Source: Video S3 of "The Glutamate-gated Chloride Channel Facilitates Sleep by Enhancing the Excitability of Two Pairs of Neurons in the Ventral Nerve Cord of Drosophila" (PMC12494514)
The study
The authors use RNAi, mutants, sleep recording and calcium imaging in adult Drosophila to test how glutamate and the glutamate-gated chloride channel GluClα act in sleep, including in neurons of the ventral nerve cord (VNC).

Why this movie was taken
It compares the glutamate response of VNC neurons with and without GluClα knockdown. The brain and VNC of 3-5-day-old flies were isolated in saline and imaged on a Zeiss LSM 980. GCaMP7s (calcium sensor, brighter when calcium rises) is driven by 23E10-GAL4, with vGluT-Trojan-GAL80 restricting expression to VNC neurons. After a stable baseline, glutamate (20 mM on the label) was applied by micropipette near the cell body. Two recordings appear in one file: the opening label is the control (UAS-Luciferin-RNAi), the closing label UAS-GluClα-RNAi. False colour shows intensity, 0 (dark blue) to 4095 (white). The red circle, not explained, is probably the measured cell. No clock or scale bar is visible in the first and last frames; frame interval and application time are not stated.

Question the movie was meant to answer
Does calcium in these neurons change after glutamate, in which direction and how fast, and does this differ between the two genotypes?

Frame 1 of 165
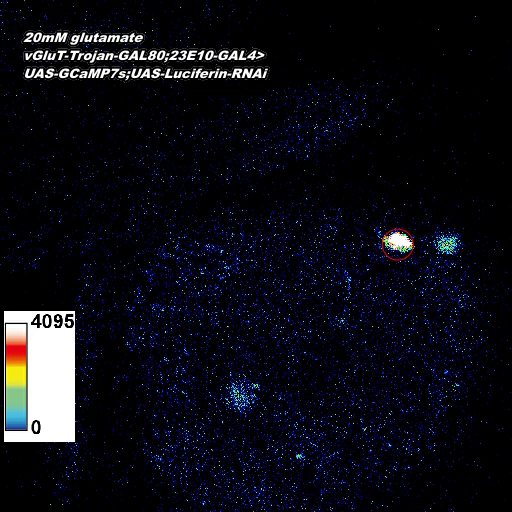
The recording shows a few 23E10 neurons in an isolated adult ventral nerve cord, reporting their calcium through GCaMP7s. The vGluT-driven GAL80 silences the driver in glutamatergic cells; in other studies, the 23E10 set in the cord includes cholinergic neurons that promote sleep. Such neurons admit calcium through voltage-gated channels when they depolarise, so the sensor follows their electrical activity indirectly. Glutamate can push them either way: cation-permeable receptors would raise calcium, whereas GluClα lets chloride through and, where the chloride gradient is inward, hyperpolarises or shunts the membrane and lowers calcium entry. This first recording is the control, whose RNAi should leave GluClα intact, so it tests the response with the channel present.

The circled soma is already very bright, with most of its area at the top of the scale, while a neighbouring soma-sized body and another farther off are much dimmer and the surrounding tissue is barely above noise. The circled cell probably has high resting calcium, from ongoing firing, but strong sensor expression or better focus would look similar. Because its signal is near saturation, a fall would show more readily than a rise. This is presumably baseline, since the application time is not given, and one frame cannot show a response.

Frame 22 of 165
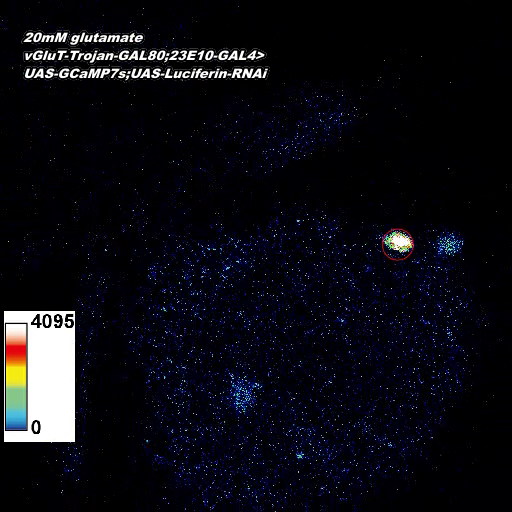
The circled neuron's reported calcium begins to slip, without an abrupt response. Its mean signal falls only about 6% over these frames, but its clipped core loses roughly 30% of its fully saturated area, so the true fall is probably larger than the mean suggests. The neighbouring soma loses more than half of its signal, starting within the first few frames, and the distant body about a quarter, while the faint signal across the cord stays almost level.

A fall in all three 23E10 cells could mean that glutamate, or a loss of spontaneous excitation, reaches them together. It could also be GCaMP7s bleaching, to which tissue that is mainly autofluorescent would be insensitive, or focal drift. Drift has support: a thin process leaving the circled soma fades, and the cord's speckle pattern changes steadily, as if the optical section were moving to another depth. GluClα opening would be expected to act fast, producing a drop that starts at a definite moment, and no such onset appears. Weak inhibition cannot be excluded. This may still be baseline, but it is a sloping one, against which any later drop must be judged.

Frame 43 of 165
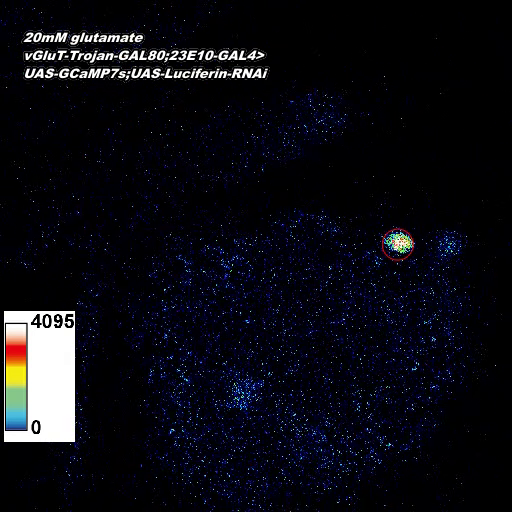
The circled neuron's reported calcium keeps falling, now more steeply: its signal drops by about 30% from frame 22 to 43, and its saturated core shrinks to roughly a quarter of the area it had at frame 22. The fall is a ramp without a step. It is somewhat faster around frame 30 but was under way before and is still going at frame 43. The adjacent soma loses more than half of what remained, and the distant one about a third, while the cord's faint signal drops only slightly.

Glutamate opening GluClα could do this in the control, by hyperpolarising or shunting the membrane so that less calcium enters while pumps clear what is inside. A slow spread of glutamate through the tissue could turn fast channel opening into a ramp. Part of the steepening is probably the core coming off its clipped ceiling, which had hidden the earlier decline. Focal drift is a serious rival: the cord's speckle keeps changing, a small bright spot fades, and the circled soma loses its wedge-like outline and becomes rounder, as expected if the section is moving through it. Inhibition is possible but not established.

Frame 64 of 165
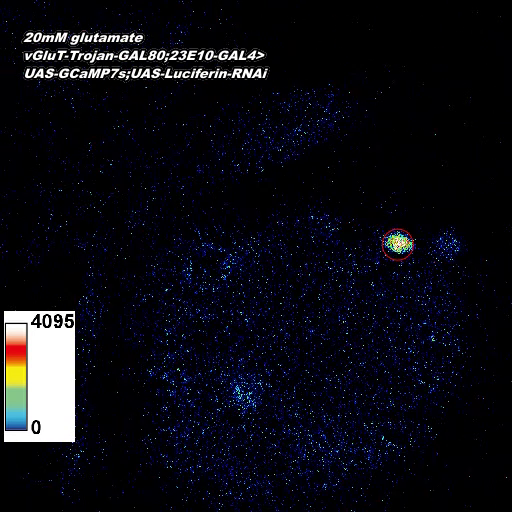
The circled neuron's reported calcium pauses and then falls further, without lasting recovery. It levels off, with a very slight rise, between about frames 43 and 50, then declines again, so that by frame 64 it is about 17% below frame 43 and little more than half of its first-frame level. The saturated core is almost gone. The adjacent soma has faded to about a tenth of its starting signal, and the distant one now stays level at about half of its own.

If GluClα causes this, the channel's effect is still building or being held, perhaps because glutamate lingers in the tissue and keeps a chloride conductance open. A brief puff that washed out, or strong receptor desensitisation, should instead let calcium climb back. Continued focal drift plus bleaching predicts the same slow loss, and the cord's speckle pattern is still changing, so persistence does not settle the cause. The soma still shows mid-to-high values, so any inhibition is partial. Apart from that small pause, no calcium rise appears, and with most of the soma no longer clipped a substantial rise would now be visible.

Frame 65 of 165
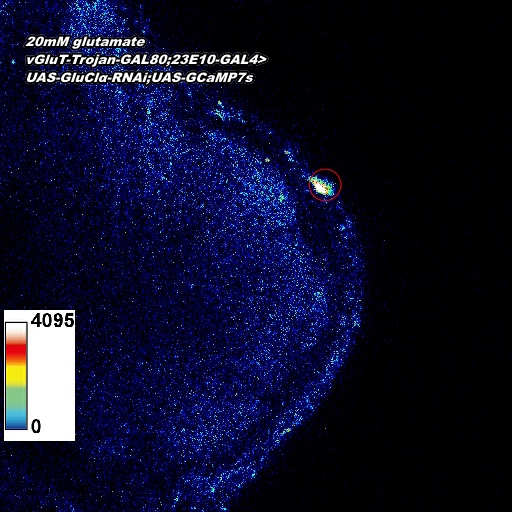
The movie now switches to a different preparation, in which the 23E10 neurons express GluClα-RNAi, so the jump in signal is not a response to glutamate. The control recording therefore ended with the circled neuron's reported calcium near its lowest, a little over half of its starting level.

In the new cord, the circled soma lies at the tissue margin, where insect cell bodies form a rind around the neuropil, and its core is already at the top of the scale. A smaller share of this soma is clipped than in the control at its start. The weak signal inside the margin is probably neuropil, though autofluorescence may contribute; it is stronger than the control's tissue signal, but that cannot be read as higher calcium from losing GluClα, because expression, depth and gain could differ.

The knockdown acts only in the driver's cells. If their own GluClα mediates inhibition, glutamate should now lower calcium less, or raise it if excitatory receptors dominate. Clipping would hide a rise in the core, leaving the mid-scale rim more informative. This is presumably baseline.

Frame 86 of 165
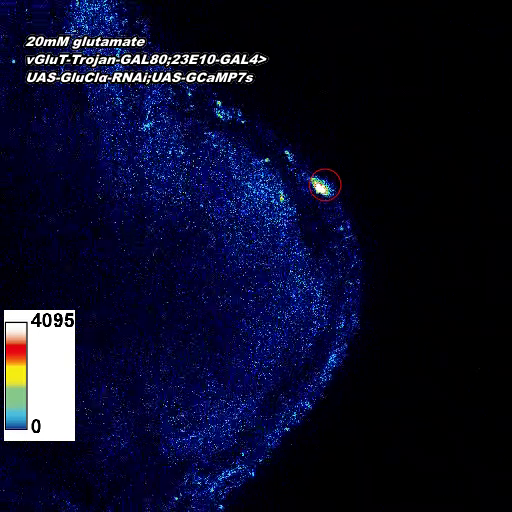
The knockdown neuron's reported calcium starts to decline slowly, with no abrupt rise or fall: its mean signal drops by about 15% from frame 65 to 86, and its fully saturated core loses about a fifth of its area. In mean signal this is no smaller than the control soma's slip over its own first 22 frames, although that core was more heavily clipped and so hid more of its fall. This neuron therefore gives no stable baseline either, and without a marked application a response to glutamate cannot be separated from drift.

The neuropil haze stays level, so uniform bleaching does not explain the decline unless the haze is mostly autofluorescence. The cell-body rind dims by about 15–20%, while a small punctum at the neuropil edge near the soma brightens by nearly half, and one deeper in rises too. Neurites could be gaining calcium while the soma loses it. A slowly shifting focal plane, leaving the soma and rind and approaching the puncta, explains all of these together more simply.

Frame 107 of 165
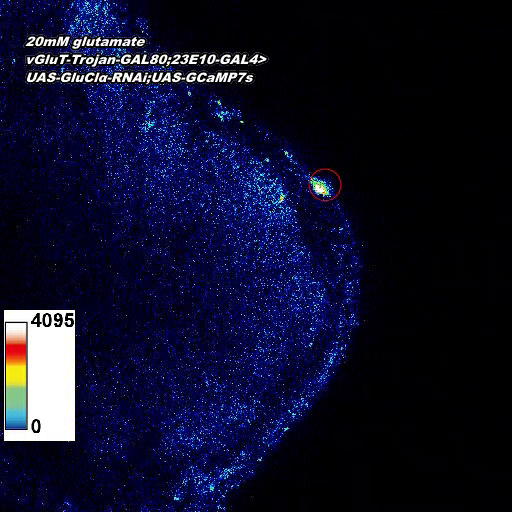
The knockdown neuron's reported calcium continues its steady decline: the soma loses a further 17% or so from frame 86 to 107, and its saturated core shrinks by more than a third. The loss runs through the whole stretch, with no clear step near frame 100. The neuropil signal holds and the edge punctum stays bright, while the rind around the soma dims slightly, so the soma's loss is not tissue-wide bleaching, but a slow focus shift remains likely.

This is the stretch matching the control's steepest fall, if application was matched, and the proportional loss here is smaller than the control's of about 30%. That is the direction expected if RNAi weakens a GluClα-driven inhibition, but unequal clipping and drift make the comparison unsafe. The soma does not brighten, so excitatory receptors unmasked by losing GluClα are not visibly driving calcium up. A slow fall could mean residual GluClα after incomplete RNAi, or reduced excitatory input from other cells that still have the channel.

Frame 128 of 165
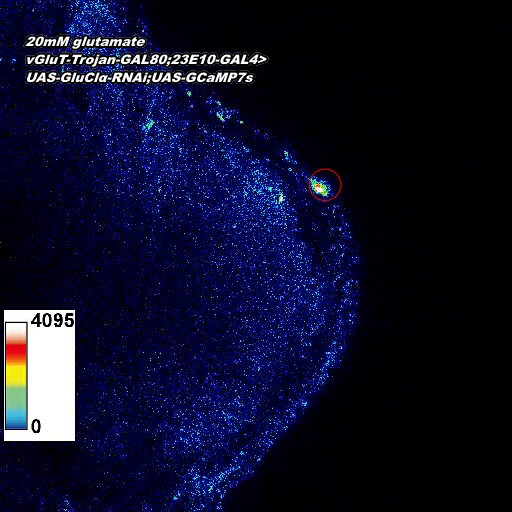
The knockdown neuron's reported calcium keeps slipping, by about another 14% from frame 107 to 128, and its saturated core shrinks by about 40%. There is no step, rebound or rise.

This recording is now as long as the whole control recording. Over that equal number of frames the knockdown soma has lost about 40% of its signal and the control soma about 46%. Both therefore declined substantially and gradually, and on the displayed scale the difference is small. The control's early clipping hides some of its fall, so the true gap could be wider. A weaker decline would fit RNAi reducing GluClα inhibition, but a similar fall in both would also fit incomplete knockdown, a GluClα-independent effect of glutamate, or drift and bleaching in both.

The punctum at the neuropil edge stays bright, while the deeper one becomes more compact and distinct and now carries more than twice its starting signal. Opposite changes in soma and puncta suit gradual refocusing better than local calcium entry, and that refocusing probably contributes to the soma's decline.

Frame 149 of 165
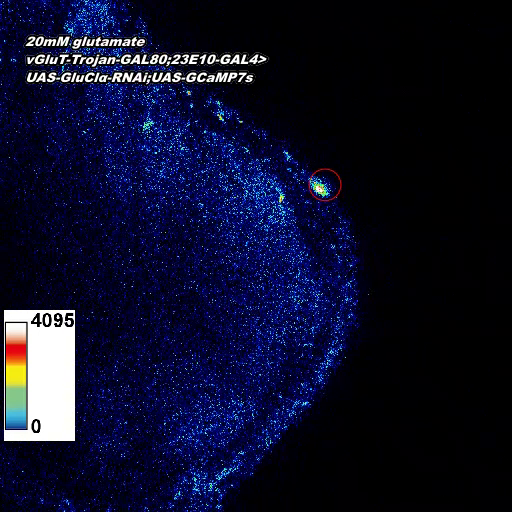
The knockdown neuron's reported calcium goes on falling, by about 17% from frame 128 to 149, leaving the soma at about half of its starting signal and its saturated core reduced to scattered high values. No delayed rise or sudden fall appears, although this recording has now outlasted the control's.

The slow loss is a trend larger than the flicker between frames, so this neuron's calcium reading is not being held steady. A slower glutamate pathway, such as the G-protein-coupled receptor DmGluRA, could in principle lower activity over such a stretch, but a loss that began with the recording and kept nearly the same pace needs no new process. The neuropil haze and the punctum at its edge hold, the deeper punctum brightens further and the rind dims slightly, the same mixture of gains and losses as before, which favours a slow focal shift with perhaps some bleaching. Without proof that glutamate reached the cell, an unexposed one could look the same.

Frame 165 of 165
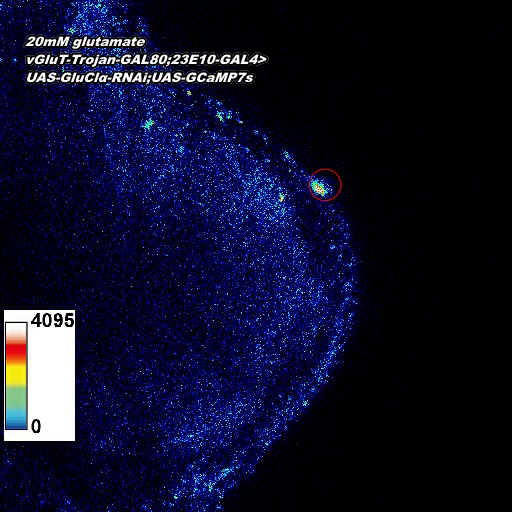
The knockdown neuron ends its recording with reported calcium at a little under half of its starting level. The decline slows over the last frames, about 6% from frame 149 to 165, and no late response appears. The punctum at the neuropil edge persists.

Across the movie, both circled somata dimmed gradually. The control lost about 46% over its 64 frames, and the knockdown about 40% over the same number and just over half by its end. Neither shows a definite response onset. The control fell somewhat further, and more so than the numbers show because it began more heavily clipped. That direction fits glutamate opening GluClα, so that chloride conductance opposes depolarisation and calcium entry, with RNAi weakening the effect, but the difference is small. No sustained calcium rise was visible in either genotype, so excitatory glutamate receptors seem not to dominate here, within the limit set by clipping.

The comparison remains weak: it is one circled cell per genotype, with unmarked glutamate delivery and signs of focal drift in both. Background-corrected, unsaturated traces aligned to application, from many cells, would be needed to establish the speed and size of the difference.

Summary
23E10 neurons of the ventral nerve cord report their activity through GCaMP7s, because calcium enters when they depolarise. Glutamate can raise it through cation-permeable receptors, or lower it if GluClα passes inward chloride and hyperpolarises or shunts the membrane.

In the control (frames 1–64), the circled soma began with most of its area near the top of the scale and dimmed gradually, at first hidden by clipping, then faster from about frame 15–20, with a brief pause at frames 43–50. It ended about 46% below its start. The adjacent soma lost about 90%, beginning at once, and the distant one about half.

In the GluClα-RNAi recording (frames 65–165), the circled soma declined steadily from the start, by about 40% after 64 frames and just over half by the end, slowing late. Neuropil haze stayed level, the cell-body rind dimmed, and two puncta brightened. Neither soma showed a sustained rise. Frame interval and glutamate timing are unknown, so these are frame counts, not seconds.

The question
The movie answers this only partly. Reported calcium falls in both genotypes, as slow ramps without a definite onset; the control's frames 29–33 hold only about 15% of its total fall. Over equal frame counts the control falls slightly more (46% against 40%), and clipping hides part of its fall, so the true difference may be larger. That direction fits GluClα mediating inhibition, with RNAi weakening it, but the margin here is small.

The movie cannot establish that glutamate caused either change, or give a latency in seconds, because application is unmarked. Structures unrelated to the circled cells also fade or appear in both recordings, which points to focal drift, bleaching may add to it, and only one circled cell represents each genotype.

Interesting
1. The genotype contrast is clearer in the companion movies, labelled 5 and 10 mM, probably of the same two preparations. At 5 mM the control falls by about 39% over 76 frames while the knockdown, though partly clipped, stays nearly level until a sudden drop in its last few frames. At 10 mM the control first rises slightly, then falls to about half within 32 frames, while the knockdown takes 81 frames to lose 40%. Higher glutamate may overcome an incomplete knockdown, or act by another route. Confidence is low, with unknown timing and possible drift. Unsaturated dose series with vehicle puffs, and a GluClα null, would test it.

2. Control somata fade to different extents: the adjacent one almost completely, the distant one by half (frames 1–64). Neurons may differ in GluClα level, shared input or glutamate exposure. Confidence is low, because the section seems to move in depth. Volumetric imaging with a calcium-insensitive red marker, and dye in the pipette, would test this. Picrotoxin could help, though it blocks GABA-A-type receptors at lower doses than GluCl (PMC6845231).

3. In the knockdown, the edge punctum brightens by over half and a deeper one about threefold, while the soma loses half. Neurites might handle calcium independently of the soma, perhaps through local glutamate receptors. Confidence is low, because refocusing is the simpler explanation. Imaging soma and neurites together in z-stacks, with a structural marker, would test it.

